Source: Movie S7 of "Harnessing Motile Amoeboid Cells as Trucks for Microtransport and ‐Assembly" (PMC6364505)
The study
The authors mix the social amoeba Dictyostelium discoideum with small particles and examine what happens to the particles as the cells crawl, with or without an attractant.

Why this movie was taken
It tests a closed microfluidic chamber, a PDMS channel on glass with narrow dead-end side branches. AX2 wild-type cells, starved about 3 h, were loaded with 4.5 µm polystyrene beads in phosphate buffer containing 10 µM BCMCM-caged cAMP. A focused 366 nm laser spot, placed in a side branch, frees cAMP, a chemoattractant for starved cells. No external flow is applied. Greyscale transmitted-light view, single panel, with no fluorescent marker described; the main channel is below and the narrow side channel runs upward. Images were taken every 30 s, but frames here are about 5 min apart by the printed clock (hh:mm), 00:00 to 06:05. Scale bar 250 µm.

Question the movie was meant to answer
How do cells and beads in the main channel and side branch behave over time when cAMP is released in the side branch?

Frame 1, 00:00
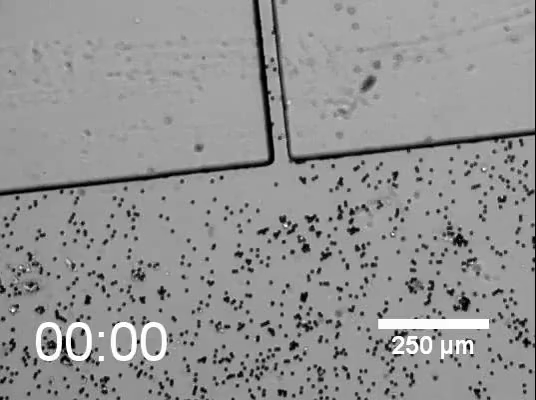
Starved Dictyostelium amoebae are sharing a closed, flow-free channel with inert beads, and the experiment asks whether cells crawling toward a cAMP source also move that cargo. From other work, starvation for a few hours switches on cAMP receptors (cAR1) and their G-protein pathway. Cells then polarise actin polymerisation toward higher cAMP and contract their rear with myosin II. They also make and relay cAMP themselves and degrade it with phosphodiesterase, so pulses can travel between cells and draw them into streams. Here the laser uncages cAMP in the dead-end branch, and diffusion should carry it through the mouth into the main channel. Beads can stick to the amoebae's adhesive surface, so a crawling cell may push or tow them; without cells, 4.5 µm beads should only jiggle.

At the start, the population shows no directed organisation. Dark particles, probably mostly beads, are scattered through the main channel as singles, pairs and small clumps, with no streams pointing at the mouth. Some clumps surround paler, granular patches that may be cells already holding beads, but unlabelled cells are hard to tell from beads at this scale. The branch, about 40 µm wide, holds only a few particles, mostly along its walls, and the area just outside its mouth is sparse.

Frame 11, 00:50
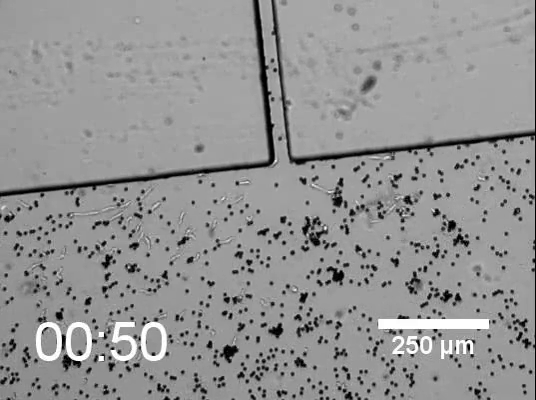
The amoebae have polarised and begun crawling toward the side-branch mouth, gathering beads on the way. Few elongated cells are recognisable early on, but by 00:35–00:50 many slender, bright cells occupy the upper main channel. Left of the mouth, many lean toward the wall and the mouth, and several form a head-to-tail chain roughly 130 µm long. This fits cAMP sensing plus relay, in which cells follow signal released by those ahead, although spontaneous pulses or wall guidance could contribute. One cell has reached the mouth's edge.

Cells are also moving cargo: a granular, bead-covered cell or small group left of the mouth appears to shift toward it by 00:25, supporting the earlier guess that such patches hold cells. Bead clumps have become larger and denser, some with cells protruding, probably because adhesive cells collect beads they meet. Beads inside the branch have barely moved, arguing against flow as the transporter; no bead delivery into the branch is visible yet.

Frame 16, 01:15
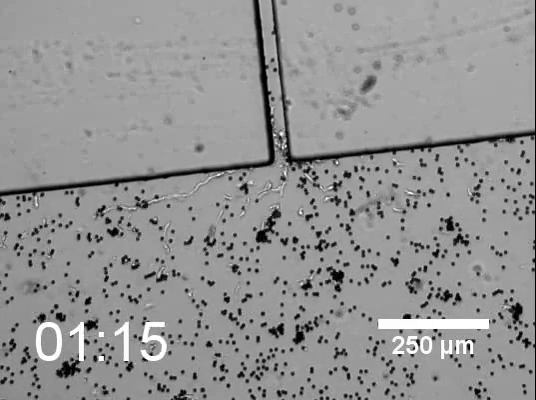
The amoebae now converge on the mouth from several sides and enter the branch, carrying beads. The first slender cells are inside by 00:55–01:00; by 01:00–01:05 many more fan in toward the opening, and those on the left join head to tail into a stream roughly 300 µm long. That convergence makes chemotaxis to uncaged cAMP, amplified by relay, more likely than wall guidance alone. In other work, streaming cells release cAMP mainly from their rear (PMC9344532), drawing followers into line, while cell–cell adhesion steadies the chain.

One dense bead clump travels steadily about 270 µm toward the mouth in 25 min, roughly 11 µm/min, typical of crawling amoebae. Cells protrude from it early on, so they are probably hauling it; it ends up touching another clump. Some large clumps stay put and beads higher in the branch barely move, again arguing against flow.

By 01:15 the leading cells are about 140 µm up the branch, and cells and beads crowd its lowest 100 µm or so, the first visible delivery of cargo there.

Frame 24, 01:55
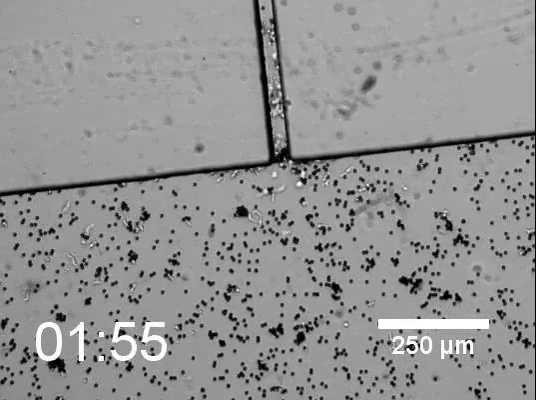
The first wave of amoebae climbs the branch with its cargo, then begins to stall, while recruitment from the main channel falters. Leading cells reach about 300 µm by 01:30, and a cluster of beads among cells advances roughly 100 µm between 01:30 and 01:40, about crawling speed. Cells and beads stand about 340 µm up at 01:50, but five minutes later the highest visible group is lower. By 01:55 cells and beads line some 300 µm of the branch and a dense bead clump sits in the mouth. Resident beads low in the branch hold their places as cells pass, while higher ones are swept up, so hauling by cells rather than flow remains the best explanation.

The left-hand stream breaks up as its leaders pull ahead; a gap opens by 01:30, and only short fragments remain by 01:35. The big bead clump comes within about 65 µm of the mouth, stalls beside the wall, then retreats by about 80 µm after 01:40, with cells attached. Cargo delivery is therefore neither one-way nor assured. By 01:55 a few cells beside the mouth have turned round and bright, and others point in varied directions. Guidance here has probably weakened, perhaps because phosphodiesterase flattens the gradient, relay lapses between pulses, or local aggregates compete as cAMP sources.

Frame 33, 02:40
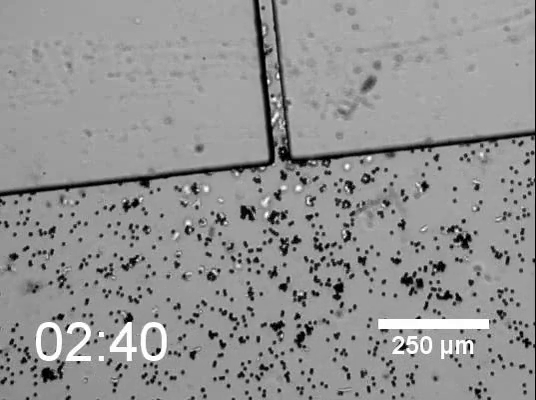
The amoebae are losing their directed, elongated form near the mouth, and recruitment has not recovered into a lasting stream. A second, weaker response does appear: around 02:10–02:30 slender cells left of the mouth gather in loose files, several roughly parallel. By 02:40 few slender cells remain there; compact, bright cells, some ringed by beads, occupy the area instead. Rounding probably reflects loss of a stable front and weaker attachment. A sudden, uniform rise in cAMP can make Dictyostelium "cringe" briefly, but cells near the mouth have been rounding since about 01:55, so receptor adaptation, bead load or light stress are also possible.

Inside the branch, the climb has stopped. The highest visible group of cells and beads slips back some 25–50 µm by 02:15 and then holds about 250 µm above the mouth; some leaders may also have climbed out of view. Behind it, the dense train thins to separate, plump cells mostly in the lower half of the visible stretch. Bead clumps persist at the mouth's edge, and the large clump outside has nearly stopped, loosening slightly. Rounded cells therefore hold cargo without transporting it far.

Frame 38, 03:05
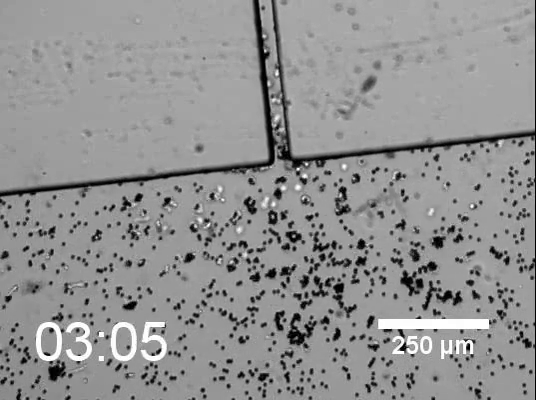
The amoebae now form two populations: arrested, rounded cells near the mouth and still-motile cells farther out. Several bright, round cells just outside the mouth barely shift over 25 min. This weakens the "cringe" explanation, since cringing normally passes within a minute or so; lasting adhesion loss, stress or injury is more likely, though the images cannot tell these apart.

Farther left, other cells remain active. A loose cluster of cells and beads gathers some 100–300 µm from the mouth, and a few slender cells reappear deeper in the channel. One bead clump moves about 130 µm obliquely toward the mouth side, fastest before 02:50 and almost stopped by 03:05; attached cells are probably hauling it.

Below the mouth, many more beads accumulate, mostly after 02:50: the bead-covered area of the channel grows by almost a fifth, and clumps enlarge, one into a ring-like form. Some beads ride on moving clumps with bright cells, but others appear singly beside neighbours that have not moved. Cells are therefore probably collecting cargo, while beads settling from above or dropping from passing cells could add to the pile. No new train enters the branch, where cells remain mostly in the lower stretch with little net advance.

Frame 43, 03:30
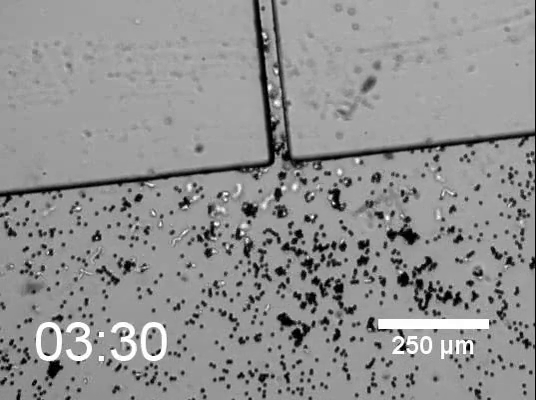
The amoebae in the main channel are regaining polarity, and their renewed motility hauls beads, though not yet as a train into the branch. The loose group of cells and beads left of the mouth closes in and packs nearer to it, while slender cells, some end to end, appear behind. Re-sensitised receptors and renewed relay could explain this, though random crawling could contribute.

Cargo moves in spurts. Left of the mouth, one clump travels about 80 µm toward the wall by 03:15, then stalls and spreads into a loose file among slender cells. To the right, another shifts about 65 µm toward the mouth side, with cells protruding. The ring below the mouth collapses into a dense mass, then separates into two clumps, suggesting that cells pull on shared beads in different directions.

Many bright cells remain rounded near the mouth. One there becomes long and straight without moving off, so shape alone does not show recovery. In the branch, bead material that sat near the entrance creeps upward and thickens about 75–100 µm in, while plump cells around it thin out. Some cargo therefore still advances slowly, probably pulled by cells hidden among the beads.

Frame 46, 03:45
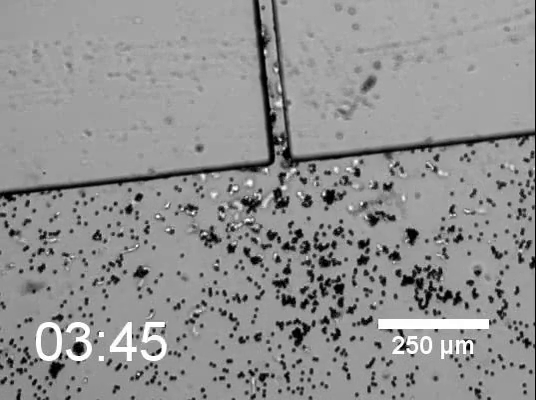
The amoebae's renewed recruitment is gathering beads beside the mouth, still without sending a new train into the branch. Slender cells left of the mouth form a loose file by 03:40, then pack end to end among the beads by 03:45. Relayed cAMP probably draws them in, and local signalling or cell–cell adhesion may hold the group there, though a barrier of crowded cargo is also possible.

Cells also split and reshape cargo. To the right, part of a large clump pulls away and advances about 60 µm toward the mouth, mainly before 03:40, while the remainder stays put. Uneven pulling by attached cells would explain this better than flow.

Near the mouth, one apparently rounded cell elongates and edges about 30 µm closer, whereas a curved cell rounds up and the straight, elongated neighbour barely moves. Inside the branch, part of the earlier bead delivery keeps creeping along one wall and now reaches about 110–125 µm up, leaving other beads near the entrance. Cells hidden in that mass are probably hauling it, so delivery continues slowly even without a train.

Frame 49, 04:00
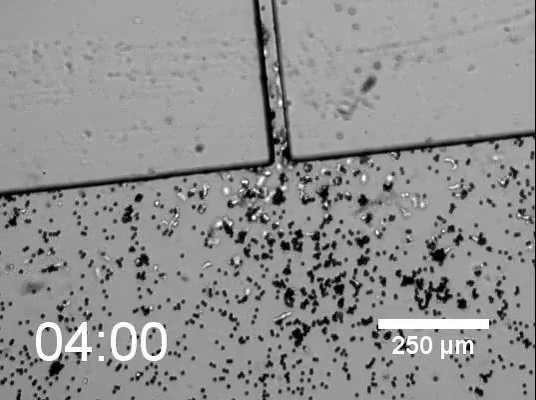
The amoebae are now crawling in from both flanks, while cargo near the mouth is pulled in opposing directions. On the right, slender cells appear by 03:50 and form a small group about 300 µm from the mouth by 04:00. On the left, several short files sit behind the packed cells. Elongated cells are now near their most numerous, probably because relay recruits from a wide area, although neither flank forms a continuous stream.

The two parts of the split clump on the right go opposite ways. The compact part that had stayed behind stretches into a tailed mass, gathers beads from the pile below it, and ends about 75 µm away, farther from the mouth. Its detached front part advances roughly 45–50 µm mouthward over the same period. Such opposite, simultaneous movements point to separate cell teams rather than flow, and the retreat of the rear part probably reflects which attached cells dominate. Another clump nearer the mouth loosens into strings of beads and cells.

One rounded cell left of the mouth creeps about 25–30 µm toward it, so a rounded cell can still move. A few bright cells appear in the branch entrance, a possible but unproven renewed entry.

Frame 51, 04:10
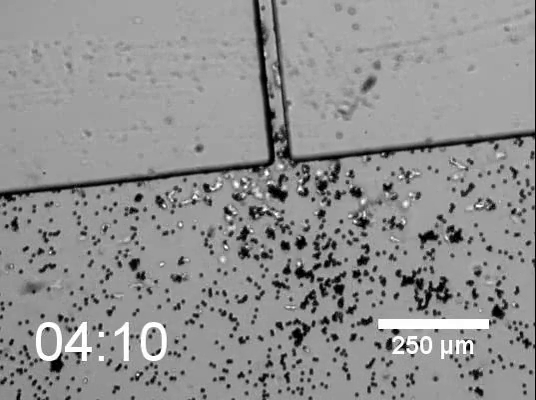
The amoebae's new recruitment wave now consolidates outside the branch, with cells joining others and gathering beads there rather than starting a fresh climb. On the left, scattered slender cells draw into a bead-bearing file about 135 µm long beside the wall, reaching the packed group near the mouth by 04:10. Relay plus cell–cell adhesion probably explains this short stream, although the wall may help align it.

On the right, the slender group breaks up: several cells look rounder at 04:05, and by 04:10 small groups of cells and beads occupy the area. Farther out, one large clump shifts about 40 µm toward the wall, mostly before 04:05, while a compact clump travels some 85 µm away from the mouth. The branching bead mass between them stays put, again favouring local hauling over flow.

Inside the branch, fewer bright cells are visible and beads remain, so the possible re-entry at 04:00 has not become a train.

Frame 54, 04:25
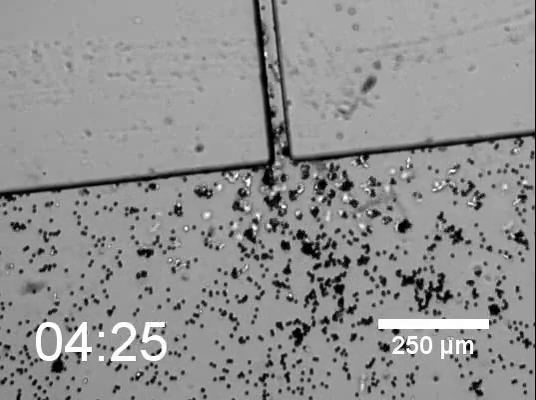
The amoebae's left-hand stream breaks up as its cells crowd toward the mouth, while cargo now converges from below and from the right. The bead-bearing file persists at 04:15, but by 04:25 it has given way to a compact bead clump with separate cells nearer the mouth. Several cells there look bright and round by 04:20, repeating the earlier loss of elongated form after a recruitment burst. Receptor adaptation between relay pulses could explain that repeat, though crowding or bead load remains possible.

Below the mouth, one clump stretches into a tail by 04:15 and then contracts into a dense mass about 55 µm closer. A compact clump on the right also advances about 55 µm, mostly before 04:20. The branching mass nearby again stays put, so attached cells, although hidden among the beads, are the likelier haulers.

A dense clump reaches the mouth's left edge by 04:25. The branch still receives no new train, so cargo is being concentrated outside rather than delivered inside.

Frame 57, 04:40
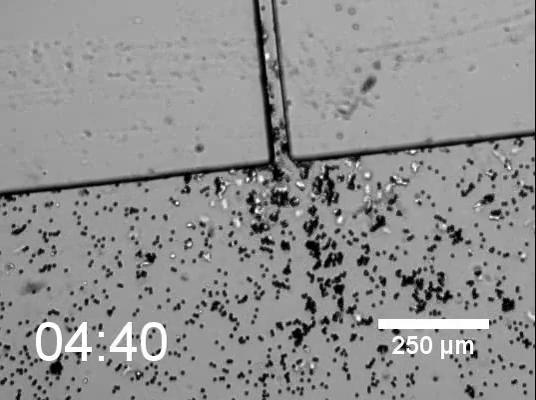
The amoebae on the right flank stay elongated and haul cargo mouthward, but crowding at the mouth still ends in bead packing rather than a climb. Slender cells are present there at 04:20–04:25 and again at 04:30, while many cells beside the mouth stay rounded, so the loss of elongated form is local rather than a response of the whole population. Beside the slender cells, a clump appears to travel about 100 µm inward by 04:35, roughly 10 µm/min, then stalls and splits. A nearer clump moves about 50 µm mouthward, while one farther out shifts about 30 µm away, so separate cell teams remain likelier than flow.

Below the mouth, the contracted mass stretches with a bright cell at its tip. Its front then breaks off toward the mouth, leaving the rear behind, which supports uneven pulling by a leading cell.

On both sides of the opening, smaller clumps merge, probably through shared adhesion. The clump at its left edge edges slightly inward, and a pale, elongated object, possibly a cell, spans the entrance by 04:40. No new train follows; beads remain inside the branch.

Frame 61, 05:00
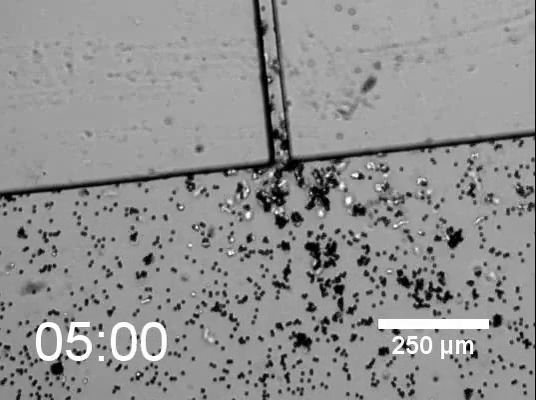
The amoebae converge beneath the mouth from both flanks and compact their cargo there, while one apparently lightly loaded cell crawls mouthward. This pale, elongated cell emerges beside the lower bead mass at 04:45 and seems to travel about 160 µm by 05:00, roughly 11 µm/min. Nearby beads barely follow, so contact does not guarantee haulage; adhesion strength or load probably matters. The mass it leaves contracts into a compact clump.

Nearer the mouth, a left-hand clump moves inward about 50 µm, and one on the right moves a similar distance with a bright cell beside it. Several loose clumps between them tighten, some around bright cells, consistent with attached cells pulling beads together. Another clump, far right, shifts about 45 µm sideways without coming closer, again arguing against flow.

The pale object in the entrance slips inward, lying about 25–30 µm inside the branch by 05:00 while beads crowd the opening behind it. It is probably a cell entering, slowly and alone. No train climbs, so a partial cargo jam is becoming more plausible.

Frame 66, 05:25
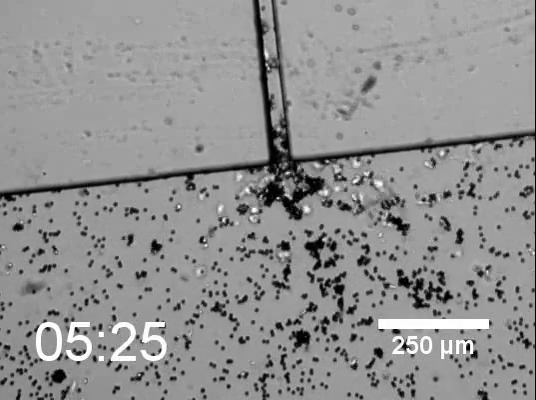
The amoebae now pull the cargo piles beneath the mouth into one mass, strengthening the case for a partial jam. At 05:00 two bead clumps flank a gap; a slender cell lies between them, pointing into the mouth, by 05:05–05:10. The clumps then draw together below it, touching by 05:20 and closing around bright cells by 05:25. Cells tethered to shared beads and crawling toward the same opening would produce this, with adhesion locking the mass together.

On the right, a compact clump travels about 125 µm inward, at roughly 8 µm/min for the first ten minutes, then slows as it meets other cells and beads. The branching mass below it barely moves, so cell hauling still fits better than flow. Nearby cells form a loose file at 05:05 that soon breaks into scattered, mostly compact cells.

Beads also push into the entrance: by 05:05 they occupy most of the lowest 25 µm or so of the branch, with a few bright cells just above. Cargo is thus entering past the crowded mouth, but no train climbs.

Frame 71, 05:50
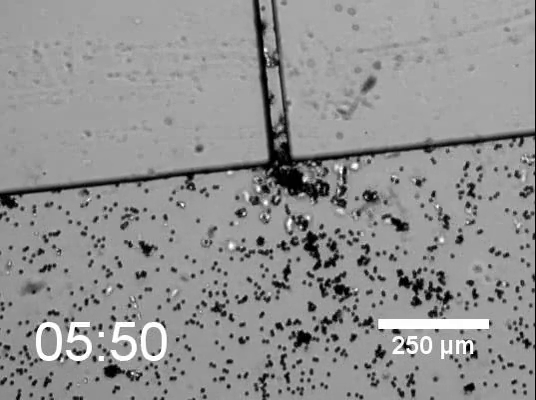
The amoebae draw the mouth mass into a tight plug in the opening, but still do not carry it far up the branch. The pile's two arms and bridge become a broad band by 05:35 and a dense core at the entrance by 05:40–05:50. Its lower tail is shed early and ends about 25–30 µm farther away, with bright cells alongside. Attached cells pulling toward the opening, with bead–cell adhesion holding the mass together, would explain this; where adhesion gives way, cargo is lost. Beads now fill almost all of the lowest 40–50 µm of the branch, but above this there is little net advance. That strengthens the jam interpretation, although a weakened internal gradient remains possible.

To the right, cells and beads form a file about 80 µm long, perpendicular to the wall, by 05:40. A neighbouring clump creeps some 45 µm mouthward and compacts.

Far left, a large clump holds nearly still until 05:40, then travels roughly 125 µm along the channel in ten minutes, at crawling speed, with cells at its edge. Slender cells are present on both flanks, so long-range recruitment has not ended.

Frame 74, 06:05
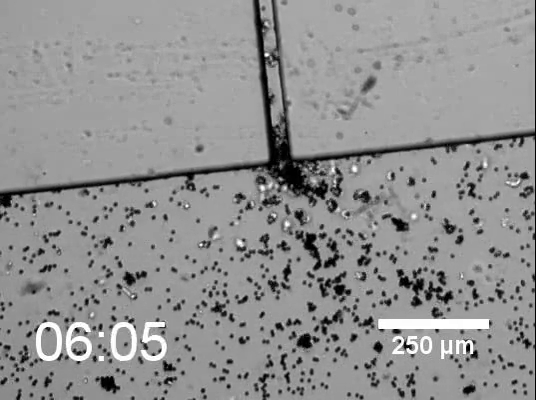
The amoebae press the plug's front farther into the branch entrance, so the partial jam now leaks rather than sealing completely. The dense core outside narrows, while tightly packed beads and granular material, probably cells, fill the lowest 50–80 µm or so of the branch. Cells pulling inward probably draw adherent cargo through gradually, but no train climbs, and a bead-bearing patch higher up barely moves. The right-hand file shortens and breaks up by 06:05, suggesting that recruitment is again brief.

On the left, a bead clump sits still until 06:00, then jumps about 75 µm away from the mouth and joins a smaller clump, with a slender cell close by. Meanwhile another slender cell, if correctly matched, advances some 55 µm mouthward. Opposite movements at crawling speeds favour cell hauling over flow. By the end, cells have concentrated cargo at the mouth but delivered it inside only in limited bursts, probably as relay, crowding and competing pulls vary.

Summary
Starved amoebae probably sense cAMP diffusing from the side branch, polarise, and haul adherent beads while relaying the signal to neighbours. At 00:00 beads lie scattered and few cells are recognisable. By 00:35–00:50 slender cells approach the mouth, some head to tail; the first enter at 00:55–01:00, leaders stand about 300 µm up by 01:30, and by 01:55 cells and beads line that stretch. The wave then stalls: the highest visible group slips back to about 250 µm, and rounded cells, rare near the mouth before 01:55, become common there and remain so. Elongated cells are most numerous again at 03:45–04:15, with short files, but no second train climbs. Instead, cells pull cargo into clumps that move in spurts, sometimes in opposite directions, while most single beads stay put, which favours hauling over flow. Inside, some beads creep up one wall to about 110–125 µm by 03:45. Many more beads accumulate below the mouth around 02:50–03:15, not all visibly carried. From 05:00 the clumps beneath the mouth merge, forming a plug by 05:40–05:50; by 06:05 it fills the lowest 50–80 µm or so of the branch. Adhesion thus lets cells gather cargo, but probably also helps it jam.

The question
The movie answers this partly. Cells converge on the mouth, enter (from 00:55), bring beads (01:15) and climb (01:30–01:50). Later cells mostly concentrate beads outside, ending in a plug that partly enters (05:05–06:05); comparing 00:00 with 06:05 shows the net accumulation. Roughly 8–11 µm/min clump travel, opposing movements and nearby stationary beads support cell-driven transport. However, some beads are left behind, others may settle from above, and delivery into the branch is limited. The cause is less certain: cAMP is not visible, no unstimulated branch is shown, and relay or wall guidance could contribute. The upper branch is out of view and no laser spot can be recognised, so arrival there cannot be judged. Distances rely on the printed bar, at which beads look about 9 µm across, twice their stated size; blur may explain this, otherwise speeds are overestimated.

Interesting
1. Cells near the mouth lose their elongated form from 01:55, and rounded cells persist there, most numerous around 04:20, while cells farther out stay elongated. This local arrest could reflect saturating or flat cAMP, bead load or light stress. Confidence is high for the change and low for the cause. Relay waves in other work recur about every 6 min (PMC10865387), so five-minute frames cannot show them. Test with the 30-second data, a cAMP reporter, adenylyl-cyclase-A-null cells and a laser-only control.

2. Clumps stretch, split and part in opposite directions (03:30, 04:00, 04:40), suggesting tug-of-war between cells sharing cargo. Confidence is fairly high for uneven pulling, lower for which cells pull. Test by labelling cells sparsely, tracking clump movement against cell number and polarity, and comparing adhesion or myosin II mutants.

3. Cargo forms a plug at the roughly 40 µm entrance (05:05–06:05). Collective pulling and adhesion may turn transport into clogging. Confidence is high for packing and moderate for a true jam, since a weakened gradient could also stop entry. Test by varying mouth width, bead density and adhesiveness while imaging cAMP.

